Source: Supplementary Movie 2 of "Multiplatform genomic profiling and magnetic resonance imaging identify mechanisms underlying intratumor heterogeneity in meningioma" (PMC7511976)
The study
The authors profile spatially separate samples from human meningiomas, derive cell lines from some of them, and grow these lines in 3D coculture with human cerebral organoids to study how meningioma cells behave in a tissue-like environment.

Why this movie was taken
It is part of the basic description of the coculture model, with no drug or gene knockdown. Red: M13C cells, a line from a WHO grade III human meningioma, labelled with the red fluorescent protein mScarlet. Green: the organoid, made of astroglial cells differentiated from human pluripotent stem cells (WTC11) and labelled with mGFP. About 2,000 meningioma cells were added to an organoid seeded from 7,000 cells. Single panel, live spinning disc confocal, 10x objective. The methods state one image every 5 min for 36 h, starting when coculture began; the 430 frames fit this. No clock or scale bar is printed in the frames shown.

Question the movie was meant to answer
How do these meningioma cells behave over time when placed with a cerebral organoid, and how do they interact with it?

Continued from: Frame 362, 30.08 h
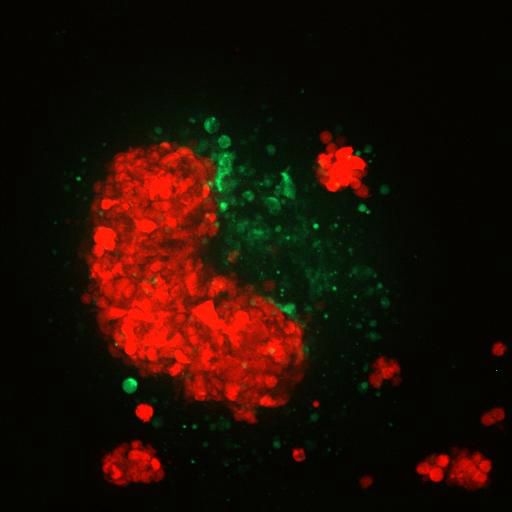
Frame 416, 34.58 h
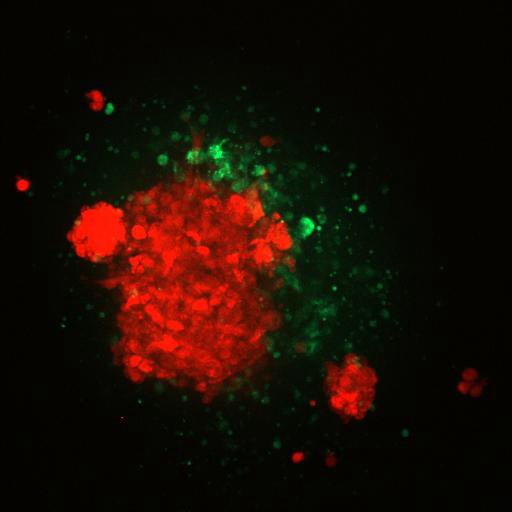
The M13C crescent closes into one compact body, so tumour tissue can round up even with glia in its hollow. The hollow shallows by 31.58 h and is largely gone by 33.08 h. The mass then shortens into a stout, rounded block by 34.58 h, consistent with junction growth and cortical tension. This favours recent fusion over glial obstruction as the reason it had not yet rounded.

Single cells meanwhile leave the mass. From about 30.25 h one cell tapers out of the flank, is a spindle free of the mass by 30.75 h, rounds by 31.17 h, spreads again with three processes by 31.42 h and is a spindle at 31.58 h. A second process reaches a round mGFP body at 30.8–30.9 h. These shape changes fit active motility.

The group drifting over the glia shows a tapered extension by 31.58 h, which spans to the mass by 33.08 h, and the group adjoins it by 33.83 h. A lower cluster joins by 33.83 h and is absorbed by 34.58 h, while a large arrival only abuts the flank.

The glia are now displaced or covered, with many round mGFP bodies around them, possibly shed. From about 34 h a process extends from the flank, and a faint M13C strand reaches among the glia. The strand could be early outgrowth, but its depth is unknown and invasion remains undemonstrated.

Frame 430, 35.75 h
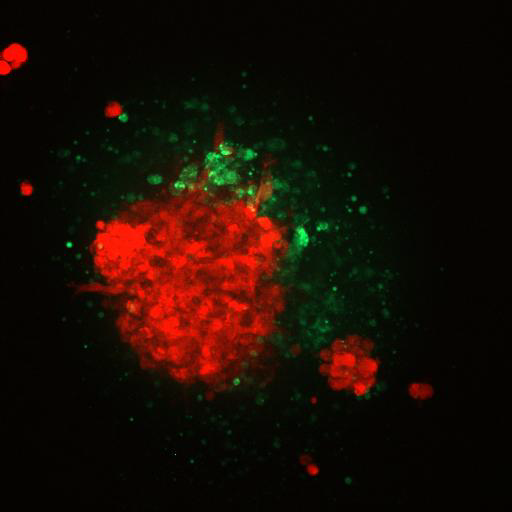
The M13C body absorbs its last large neighbour while extending cells outward, so cohesion and outgrowth now run together. Cells at the contact with the flank cluster taper inward by about 35.00 h, the gap closes over the next half hour, and by 35.75 h the cluster is a broad embedded lobe, resolving its unproven fusion. The body loses its waist and becomes rounder, where elongated cells line up across the middle, probably under actomyosin tension.

The flank process shortens to a stubby form by about 35.00 h, then reaches out again to roughly three cell diameters by 35.4 h and ends with a forked tip at 35.75 h. Among the glia, the earlier strand persists and a second is distinct by 35.58 h. Withdrawal followed by regrowth favours active protrusion over brief stretching. The flank process grows where little mGFP is visible, so outgrowth may not require glia. mGFP overlaps the second strand's base, through stacking, contact or uptake.

The movie thus shows cohesion dominating, with the glia displaced or covered. Late outgrowth among glia makes invasion plausible, though unproven without depth.

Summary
M13C cells bind one another more readily than they mix with the astroglia, so the system sorts into tumour masses on a glial ball and then one tumour body beside it. At 0 h the tumour cells are round, single or in small groups around a compact glial tissue. By 4.5 h they form grape-like clusters, on the glia and off it, and by 9 h these fuse into rim masses. From 9 to 24 h clusters dock within minutes, probably delivered by settling or flow, fold about small contacts, then round up over hours, as expected from cadherin junctions and cortical tension, neither of which is measured here. Glia and masses turn together repeatedly from about 11 h, indicating mechanical linkage. Three compact masses stand out by 22–23.5 h, meet between 26.6 and 28 h, form a crescent by 30 h and a single body by 34.6 h. Meanwhile the visible glial mGFP dims, most steeply between 12 and 15.3 h (about 30%), its outline breaks up, and scattered round mGFP bodies accumulate. Single M13C cells extend processes from about 23 h, one leaves the mass at 30.25–30.75 h, and longer processes stand out from about 34 h to the end.

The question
The movie answers partly. It shows clearly that M13C cells aggregate, fuse and compact (0, 12.58, 23.50 and 35.75 h), and that masses stay associated with the glia while recruiting free clusters. Shared turning at 11–12.6 h, while debris stays fixed, supports attachment. The tumour–glia boundary stays mostly sharp, consistent with cohesion outweighing mixing. In the companion movie of grade I M10G cells, early clustering and rim masses look similar, but the masses remain separate to the end and no comparable long processes are seen, so clustering is not special to M13C while full fusion and outgrowth may be. Invasion is not settled: strands among glia at 34–35.75 h could be early infiltration, but without depth they could lie above or below. Whether tumour cells damage, displace or merely hide the glia is also unresolved, since no organoid-only control is shown. Each line is seen with one organoid.

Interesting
First, M13C cells switch between rounding and protrusion. A single cell extends, withdraws and re-extends processes at 23.1–23.8 h, a front of cells reaches across to another mass at 26.5 h before the masses fuse, and after fusion a cell leaves the body and others send out long processes, one where little mGFP is visible. Fusion is therefore not required, though time in culture or tension might increase it. I am fairly sure of the protrusions, unsure of the cause. Tumour-only spheroids, depth stacks and actomyosin inhibition would test it.

Second, the glial ball dims and loses its continuous outline as round mGFP bodies accumulate, some carried by tumour clusters. Similar bodies increase late in the grade I movie too, so shedding need not be caused by M13C, whereas the dimming is milder there. Bleaching, tilting, death or compression could contribute, and mGFP within tumour masses could be uptake or overlap. Viability dyes, organoid-only controls and high-resolution sections would separate these.

Third, the glia and attached masses reverse their rotation repeatedly, by roughly 10° at a time, and one turn brought a rim cluster into contact. Motion may therefore speed tumour fusion. I am confident of the turning but not its driver. Embedding the coculture or tracking inert beads would distinguish flow from cell-generated forces.

